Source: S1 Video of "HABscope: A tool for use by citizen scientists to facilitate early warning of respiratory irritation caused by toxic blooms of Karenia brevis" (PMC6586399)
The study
The authors build a low-cost portable microscope with an iPod camera. Volunteers film drops of seawater, and software on a server estimates the concentration of the toxic, swimming dinoflagellate K. brevis.

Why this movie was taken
It illustrates the software at work on a field sample. Single panel, transmitted light, no stain; field samples were filmed live on a depression slide at 40X for 30 s. The software looks for moving regions, ignores stationary objects, and passes candidates to a neural network that sorts them into K. brevis or not K. brevis. Red target markers mean not K. brevis; green markers are not defined in the text but presumably mean K. brevis. Overlaid text gives program name, date and clock, current cell count, maximum count and estimated cells per litre. The printed clock probably records processing, not filming, so true frame timing is uncertain. No scale bar.

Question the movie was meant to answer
Which objects in the sample does the program mark, how does it classify them, and what count does it report over time?

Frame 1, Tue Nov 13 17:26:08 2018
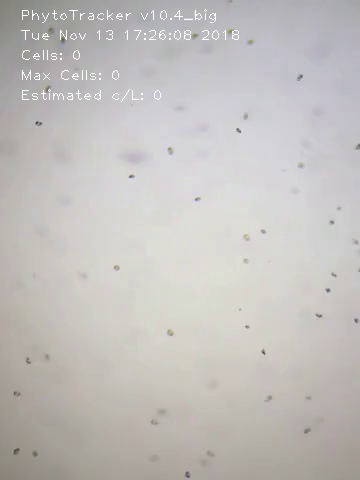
The drop holds a suspension of small plankton-sized bodies, many of them probably living *Karenia brevis*, though a still frame cannot confirm the species. From other work, *K. brevis* is a flattened, unarmoured dinoflagellate about 20-40 µm across. A transverse flagellum beating in its girdle groove spins the cell, while a trailing longitudinal flagellum pushes and steers, so it swims forward with a turning, fluttering motion. Its chloroplasts feed it by photosynthesis. Its brevetoxins hold voltage-gated sodium channels open, and when surf breaks cells and throws toxin into the air, people's airways become irritated; hence the interest in cells per litre.

The test uses swimming as a first sign of life, then appearance to separate *K. brevis* from other moving particles.

At the start, several dozen bodies lie scattered singly through the drop. Some are sharp and others faint, so they occupy different depths. In the close-up, some are rounded with a tinted, granular interior, consistent with pigmented chloroplasts, while others look dark and narrow or two-lobed, perhaps the same flattened cells turned edge-on, or other species or detritus. The count is zero and nothing is marked, most likely because motion has not yet been measured, so zero does not mean cells are absent.

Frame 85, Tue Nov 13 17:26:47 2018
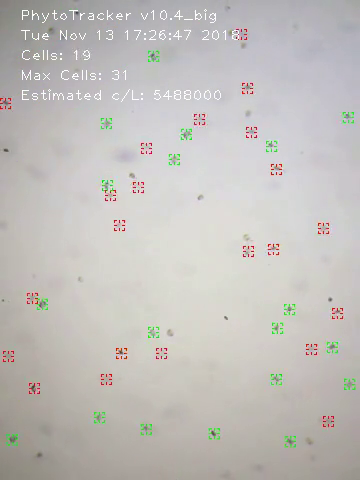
Many of the bodies are swimming: between the two frames most have left their original positions, while several immobile neighbours stay almost where they were. Bulk flow should have carried the free ones together, so self-propulsion by flagella is the likeliest cause, although the flagella are not resolved. The immobile bodies may be cells stuck to the glass, resting or dead, and go largely unmarked. At least two that first hold still later leave. One, left of centre, turns from rounded to narrow and dark almost in place, then creeps away, as a resting cell resuming swimming might.

Departing cells also leave a trace in the marking. Early on, rejected markers reach 42 while accepted ones drop to 5, and about a third of the early rejected markers frame empty water, some where a cell lay at the start. Such a marker records a departure, not another species.

At the end, the markers of the class that is not rejected number 19, matching the reported count, so they mean *K. brevis*. The count climbs from 0 to a maximum of 31, then falls. Division cannot explain that within seconds; cells turning, changing depth and crossing the field probably change which ones are recognised. Some faint rejected bodies could therefore be defocused *K. brevis*. The estimate follows the maximum, so it holds at 5,488,000 cells/L as the current count falls.

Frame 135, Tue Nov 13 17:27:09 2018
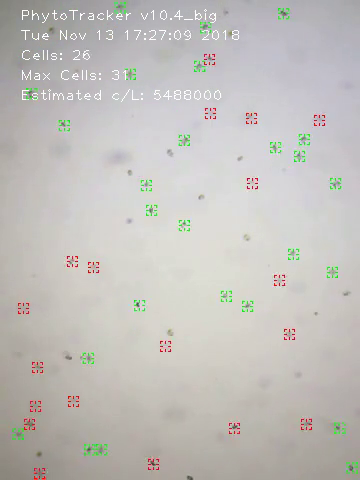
Swimming goes on without obvious slowing: most free bodies have again changed places, while a few rounded ones remain where they were, which still favours self-propulsion over bulk flow. The two behaviours may be interchangeable. One body below and right of centre, accepted early in the interval, then sat unmarked in one place for several seconds of printed clock before edging off it under fresh marks, suggesting a pause followed by renewed swimming, though attachment and release or a collision could look the same.

The count swings repeatedly between 14 and 26 and ends at its highest. Marked bodies of both classes rise only from 41 to 45 between the two endpoints, so most of the gain lies in the accepted share. Cells rolling to show a more recognisable face or moving into focus probably explain this, along with exchange of cells across the field.

Unmarked does not always mean immobile, because some unmarked bodies now occupy new positions. The maximum and estimate stay unchanged.

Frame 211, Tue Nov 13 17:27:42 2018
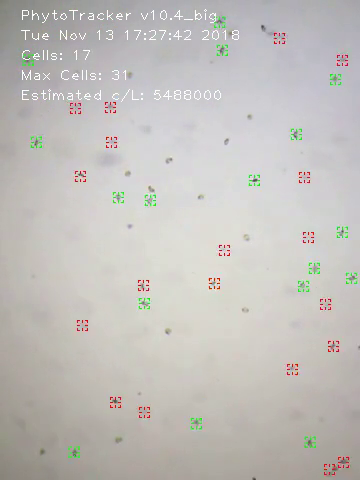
Swimming continues, but some cells have probably stopped travelling, taking them out of the detected pool. Most free bodies change places again. At least three bodies, however, are newly parked at spots that were empty at the start of the interval, and they hold there to the end. One, low in the field, is accepted at first and then stays unmarked in the same place. Another, near the centre, begins as a dark swimmer that meets a second one; the two stay close together and turn for a while before one settles. Cells touching the glass, pausing or being injured are all possible causes; arriving debris or clumps could look similar.

Stopping need not be all-or-nothing. A body below the centre barely shifts throughout, yet is accepted, dropped, accepted again, rejected and finally unmarked. Beating flagella may rock or spin it in place, though drift or a passing swimmer could also trigger a mark. So marking does not always mean travel.

The count starts at 26, reaches 29, sinks to 11 and recovers to 17, while rejected bodies swing between 11 and 27 and end where they began, at 19. Stopping probably explains part of the lower count, alongside turning, focus and exchange across the field; it is not evidence of cell death. The maximum and estimate hold.

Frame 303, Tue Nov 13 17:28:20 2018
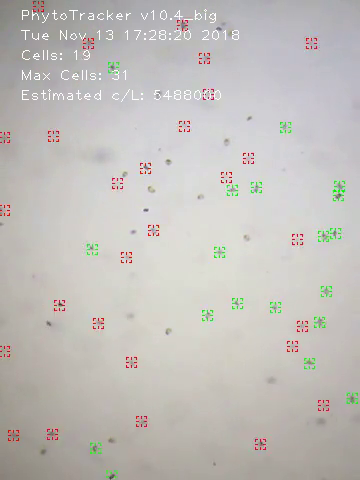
Many cells go on swimming, while some bodies that stay in place turn over, showing that parked need not mean rigidly stuck. Near the centre, one body changes from narrow and dark to rounded and tinted, its upper neighbour does the reverse, and a two-lobed body becomes compact, each within about its own width. This supports the earlier idea that some narrow and rounded bodies are the same flattened cell seen edge-on and face-on. Weak flagellar beating could turn them, but swimmers pass close to all three, so wakes or contact are also plausible.

Below centre, a dark body creeps sideways in small steps, at times accepted, rejected or unmarked on the same slow path, consistent with slow movement and changing orientation.

The count swings widely, down to 9 and up to 23, and ends at 19, while rejected bodies rise from 19 to 28. More bodies are therefore being detected as moving at the end, probably through exchange, refocusing and renewed motion, not growth. The maximum and estimate hold.

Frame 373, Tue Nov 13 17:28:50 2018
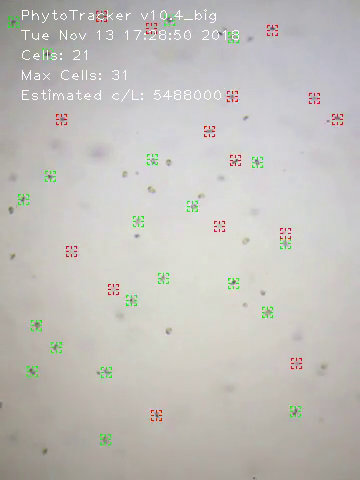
Swimming continues without obvious slowing, and cells keep passing between travelling and parked states in both directions. Most free bodies have changed places, while a group of rounded, tinted bodies near the centre stays put. A rounded body above this group holds its place early on, then vacates it as rejected markers appear alongside, suggesting resumed swimming, although a bump could free it. Conversely, a small body right of centre ends up parked and unmarked where first an accepted and then a rejected mark lay close by. This is probably one cell slowing to a stop, though its identity across those marks is uncertain.

A small dark body below the parked group creeps by roughly its own width while several neighbours hold still. Weak propulsion or local drift could explain that.

The count dips to 11, leaps to 25 within a few printed seconds and ends at 21, while rejected bodies fall from 28 to 15. Cells leaving focus, stopping or crossing the field could shrink the rejected pool; reclassification may also contribute. The maximum and estimate hold.

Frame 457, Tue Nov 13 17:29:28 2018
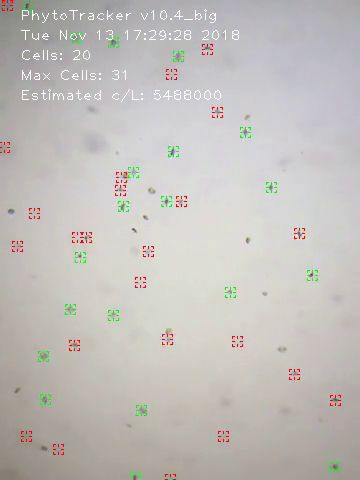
Swimming continues, and one cell near the centre probably changes orientation before setting off. A rounded, tinted body there holds its place while turning dark and narrow; its spot is then accepted as *K. brevis*, and later marks, switching between accepted and rejected, shift away in small steps. This fits a resting cell tipping edge-on and slowly swimming off. Just above the central group, another rounded body turns dark, then two-lobed, and shifts by about one or two widths before being accepted.

Other parked bodies stay even when jostled. A dark swimmer passes right over the left member of the central group and emerges below it, and another crosses a parked body farther up; both parked bodies keep their spots, the second looking paler and slightly rounder afterwards. A body right of centre also goes from rounded to dark and narrower without leaving. Contact alone is therefore not enough to free a parked cell, which favours firm attachment for these and active beating for those that leave, though local wakes remain possible.

The count dips to 13, reaches 25 and ends at 20, while rejected bodies rise from 15 to 24, passing 30 on the way. Parked bodies becoming active, refocusing and exchange could all contribute. The maximum and estimate hold.

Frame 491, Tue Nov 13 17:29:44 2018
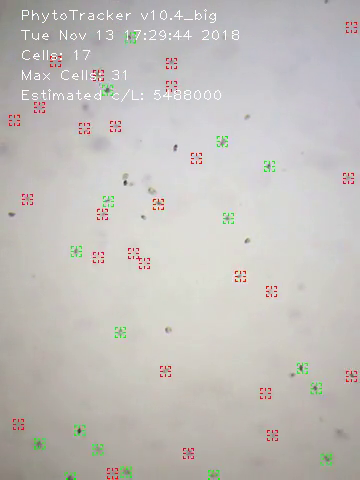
Most free cells keep swimming while others leave the parked state. In the lower right, a pale parked body is rejected in place, then darkens and is accepted after a small shift; a darker swimmer reaches it, the two touch and turn together, and both end lower, beside a third dark body. Turning again precedes departure, but here the visitor may have freed the cell. Near the centre, a rounded body that markers had crowded is unchanged in its long-held spot, so the visitors did not dislodge it.

Just below it, two bodies gradually converge until they touch or overlap; the dark one then comes to lie against the parked body, a paler one beside it. Chance encounter or hydrodynamic attraction is likely; nothing shows fusion or mating. Above them, a dark body stays within about its own width while accepted, rejected, accepted again and finally unmarked, probably rocking rather than travelling.

The count rises to 25, falls to 10, then recovers to 17. Rejected bodies number about 30 at the low point, up from 24, ending at 26, so reclassification and exchange explain the dip better than lost motility. The maximum and estimate hold.

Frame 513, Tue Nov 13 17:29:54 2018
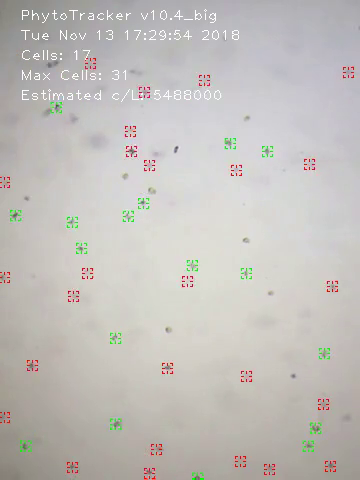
The two bodies that had nearly touched near the centre now part. The dark one slips past its rounded neighbour and heads away in a steady track, while the rounded one holds its place. This favours a passing encounter over lasting attachment and gives no support for fusion or mating.

Slow, probably flagella-driven creeping is prominent. Two dark bodies below the central group shift sideways by a few body widths in small steps, past rounded bodies that stay put. Their shared direction leaves a weak local drift possible, but others creep in different directions, arguing against a field-wide current. In the lower right, one swimmer leaves its dark neighbour along a continuous path, briefly rejected on the way, so the label can change during one cell's swim. A small body right of centre goes from rejected to unmarked without leaving its spot, perhaps settling.

The count touches 20 and returns to 17, with 26 rejected at both ends, so exchange between states roughly balances. The maximum and estimate hold.

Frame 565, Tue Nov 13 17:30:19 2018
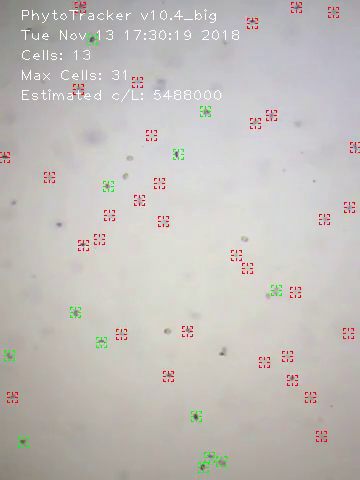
A parked cell near the centre turns and then leaves, again linking reorientation to departure. The rounded lower member of the central group darkens almost in place, is accepted, then creeps off in small steps, marked as rejected. Just above, another probably settles: an accepted mark gives way to a rejected one slightly lower, then to a pale, rounded, unmarked body.

From the right, one cell creeps steadily to a parked body, stops against it and stays for the rest of the interval, its label changing repeatedly. Contact, the glass or a pause could have stopped it. Meanwhile another cell crosses from centre to left on a smooth track, and dark bodies low in the field creep upward or rightward, which favours flagellar propulsion over a shared current.

The count peaks at 27, drops to 12, returns to 25 and ends at 13, while rejected bodies rise from 17 at the peak to 33. Total marks, 44 at the peak and 46 at the end, barely change, so changing orientation, focus and membership explain the drop better than lost motility. The maximum and estimate hold.

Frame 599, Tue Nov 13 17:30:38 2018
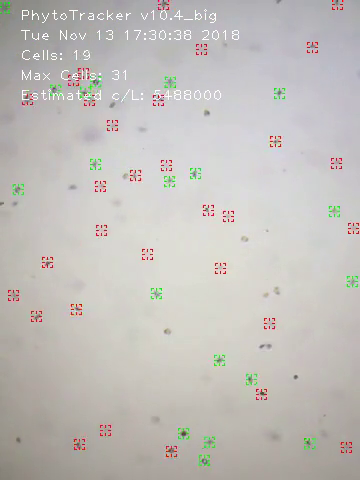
Swimming continues, and cells still pass both ways between parked and moving. The upper of two rounded bodies near the centre turns dark and narrow in place, is accepted, then probably slides down beside its still-parked neighbour, where a rejected mark now sits. This repeats the sequence of turning first, then creeping off. Two others settle. A cell above and to the right loses its mark early and holds its spot. The one that earlier stopped against a parked body stays put, first accepted and later unmarked and rounded, so that stop has lasted, though why it stopped remains unknown.

On opposite sides of the central pair, one cell creeps up and left while another creeps down and right. Such opposed tracks favour flagellar propulsion over shared drift. Both are briefly rejected on the way, probably as they turn.

The count jumps to 22, dips to 15, leaps to 27 just before the end and finishes at 19. In that last leap rejected bodies fall from 37 to 24 and then return to 31, with the total near 50 throughout, so the same swimmers are mostly being relabelled. Changing recognition and exchange of cells explain this better than growth. The maximum and estimate hold.

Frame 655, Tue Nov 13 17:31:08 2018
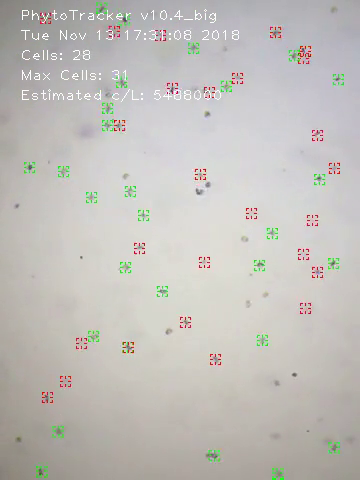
The drop keeps its mix of swimming and parked cells, with clear exchange between them. Right of centre, the rounded cell that had apparently stopped against a parked body leaves: it is accepted, then rejected almost in place, then accepted again as it moves up and away, so that stop was reversible. Just below, another body does the reverse, holding one spot while accepted, then rejected, and finally pale and unmarked.

Left of centre, a dark body heads down and left in progressively shorter steps, then stays put yet remains marked. A swimmer slowing against the glass or beating weakly and rocking would fit; settling debris is less likely given its steady track. Near the central axis, a dark body arrives and parks, and a second later lies almost against it, without evidence of fusion.

The count dips to 16, reaches 23, dips again, then jumps to 28, while rejected bodies fall from about 31 to 26. Rapid turning, refocusing and exchange fit this better than growth. The maximum and estimate hold.

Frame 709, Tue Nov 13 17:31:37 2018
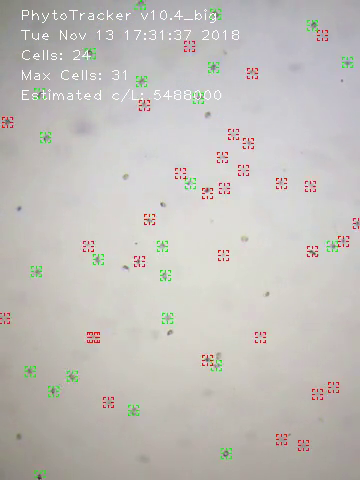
The cells are still swimming well, and the pairs seen near the central axis again prove temporary. The two-lobed body leaves its dark neighbour early, which supports a passing encounter rather than fusion. The neighbour keeps nearly the same spot, slips down by roughly its own width, mostly late on, and is then marked as rejected; weak beating or a passing swimmer's wake could move it.

Two cells probably settle. Left of centre, one holds its place while accepted, then stays there dark and unmarked. Low near the centre, another is accepted in one spot, where a pale, rounded, unmarked body later sits. Rounded bodies nearby remain parked as swimmers pass.

The count touches its old maximum of 31, falls to 17, rebounds to 28 and ends at 24. Rejected bodies rise from about 22 at the peak to 32 at the trough, so changing orientation and focus explain most of the swing. Matching 31 so late argues against a marked loss of motility. The estimate holds.

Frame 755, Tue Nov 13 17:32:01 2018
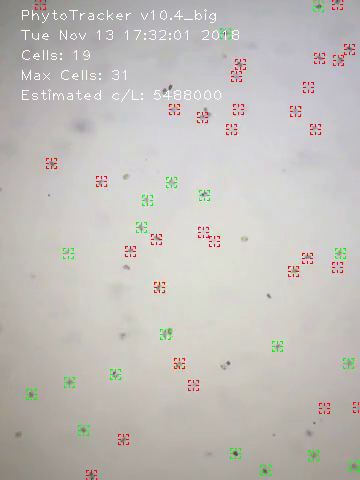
The cells are still swimming and still trading places between parked and travelling. Near the centre, a rounded parked body holds its spot until accepted marks crowd it, then vacates it. It may have swum off by itself or been bumped or stirred loose by a visitor. A dark body at the left margin holds, shifts slightly when marked rejected, and is later gone, probably swimming out of the field. The dark body near the central axis loses its rejected mark, sits unmarked for most of the interval, and is accepted almost in place at the end, so small rocking may be enough to bring it back into the count. Right of centre, a rounded body turns narrow yet stays put.

Below centre, a body lingers beside a rounded parked cell and ends almost touching it, which doesn't establish attachment.

The count peaks at 29 and ends at 19, while rejected bodies rise from about 19 to 30. Total marks barely change, so changing recognition explains this better than lost motility. The maximum and estimate hold.

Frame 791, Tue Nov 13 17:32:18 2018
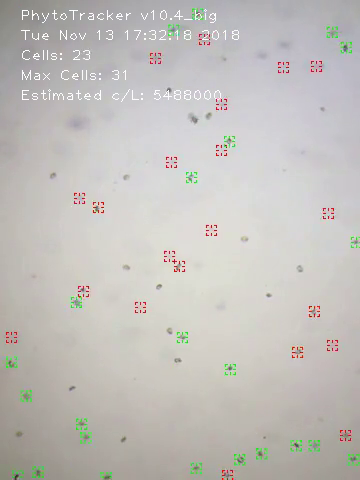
Swimming continues, but several cells join the parked pool. Left of centre, one rejected body shifts slightly, holds its new spot while accepted, then becomes rounded and unmarked. Below centre, another goes from rejected to accepted to unmarked almost in place. Two more lose their rejected marks and stay put.

The body that had nearly touched a rounded cell below centre slips beneath it and stops just to its right, again favouring a passing encounter over attachment.

Farther left, a swimmer travels steadily leftward past a slowly creeping dark body, which moves faster downward around that time. Its own flagella or the swimmer's wake could explain this. Both briefly lose their marks while close together, so cells can drop out of the count while still moving.

The count touches 26, dips to 17 and ends at 23, while rejected bodies fall from 30 to 21. Settling accounts for at least four of the lost rejected marks; exchange and reclassification probably contribute. The maximum and estimate hold.

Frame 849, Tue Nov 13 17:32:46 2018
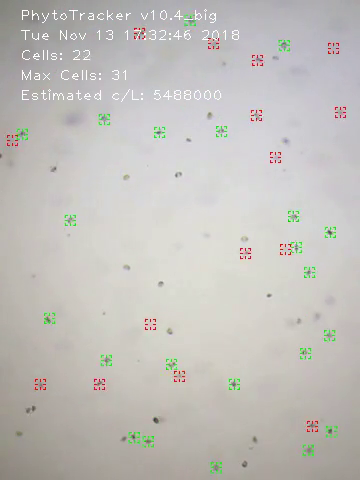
The cells go on swimming, and another close pair comes apart. Above centre, what looked like one two-lobed body separates into two: one swims straight up and right, while the other curves slowly past a parked, rounded neighbour that holds its spot. Temporary contact or overlap explains this better than fusion.

Another cell swims steadily down and right along a nearly straight path, yet its label alternates between accepted and rejected. This shows classification changing without any obvious change in propulsion, probably as the flattened cell rolls.

Exchange with the parked pool runs both ways. Right of centre, a parked body shifts, is rejected, then accepted as it creeps upward. Two others settle: one above centre creeps left and stops, its label switching between accepted and rejected before it goes largely unmarked; one low in the field barely moves before losing its accepted mark.

The count ranges from 17 to 29, ending at 22. Rejected bodies stay between 18 and 27, then drop from 26 to 15 in the last step. Cells could not all settle or die so abruptly, so this is a momentary lapse in detection. The maximum and estimate hold.

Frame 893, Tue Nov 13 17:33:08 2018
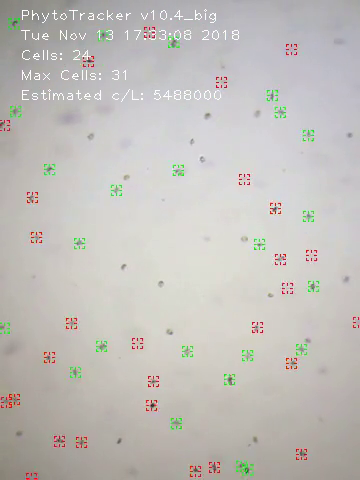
The cells keep swimming, and more of them are detected as moving. Low on the left, a close pair parts: one body creeps steadily up and right, its label alternating, while the other works down and right. That argues against lasting attachment or shared drift.

Right of centre, a cell creeps leftward at an almost even pace toward a pale parked body that never shifts. It goes briefly unmarked on the way, so slow swimmers can still be missed.

Activity need not mean travel. Below centre, a dark body moves up early, then stays within about its own width while accepted and finally rejected. Another to its right behaves similarly, accepted almost throughout. Weak flagellar beating probably rocks or spins both, though passing wakes could contribute.

The count dips to 15, climbs to 30, one short of the maximum, and ends at 24. Rejected bodies rise from 15 to 28, so total marks recover from 37 to 52, showing that the low total at the start was not death. Renewed motion, refocusing and exchange are likelier than growth. A count near the maximum this late shows no loss of motility. The maximum and estimate hold.

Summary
The drop holds live plankton, many probably *Karenia brevis*. In this species a girdle flagellum spins the cell and a trailing one pushes it. From 17:26:47 to the end at 17:33:08, most free bodies kept changing places while neighbours stayed put. Tracks point in nearly all directions and almost cancel, and the swimmers moved roughly eighteen times faster than a large out-of-focus blur that drifted across the upper left. Flagellar swimming therefore explains the motion better than bulk flow, though flagella are not resolved. The 894 frames would fit a 30 s recording at about 30 frames per second, so the seven printed minutes probably cover only half a minute of swimming.

Swimming and parking were largely interchangeable. Some bodies turned in place (17:28:20), some turned and then crept off (17:26:47, 17:29:28, 17:30:19), and others settled (17:32:18). Three bodies, one left of and above centre, one right of it and one below, kept nearly the same spots throughout, the first even when a swimmer passed over it (17:29:28). Close pairs repeatedly parted (17:29:54, 17:31:37, 17:32:46), so none showed fusion.

The count rose from 0 to 31, then fluctuated between 9 (17:28:03) and 31, which it reached again at 17:31:13. When accepted marks rose from one frame to the next, rejected ones usually fell, so relabelling explains much of this, alongside focus and exchange across the field, rather than growth or death. Swimming speed and total marks showed no lasting decline.

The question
The movie answers it partly. What is marked is clear: mostly moving bodies, plus some rocking almost in place, while most parked bodies go unmarked. In the first printed seconds about a third of rejected marks frame empty water, some where cells had just left. Accepted markers match the count (19 at 17:26:47), so they mean *K. brevis*. The reported numbers are also clear: 0 at 17:26:08, 19 at 17:28:20, 17 at 17:29:54, and 24 at 17:31:37 and 17:33:08. The estimate stays at 5,488,000 cells/L because it follows the maximum, set within half a printed minute.

Accuracy is not answered. Labels flip along single tracks (17:29:54, 17:32:46), parked cells are missed, and no independent identification or manual count is shown. Faint bodies are almost never accepted, whereas about two thirds of the darkest are, so *K. brevis* out of focus are probably rejected.

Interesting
1. Some parked bodies turn from rounded to narrow before creeping off. This could be weak flagellar beating that frees a resting cell from the glass. Confidence is moderate that the sequence recurs, low on cause; wakes or bumps could do it. High-speed imaging of flagella, with killed cells as controls, would test it.

2. Three bodies hold their spots all movie, and the one below centre still changes outline. They may be resting, injured or stuck living cells. Confidence is high that they stay, low on their state. Viability staining, chlorophyll fluorescence and repeats on non-stick slides would separate these.

3. Labels flip during steady swimming: about four in five of the well-isolated tracks change label at least once. One flattened cell may look acceptable face-on and be rejected edge-on, or slip in and out of focus. Confidence is high for flipping, moderate for rolling as its cause. Filming a pure *K. brevis* culture with orientation tracking would test this and show how many rejected bodies are really *K. brevis*.

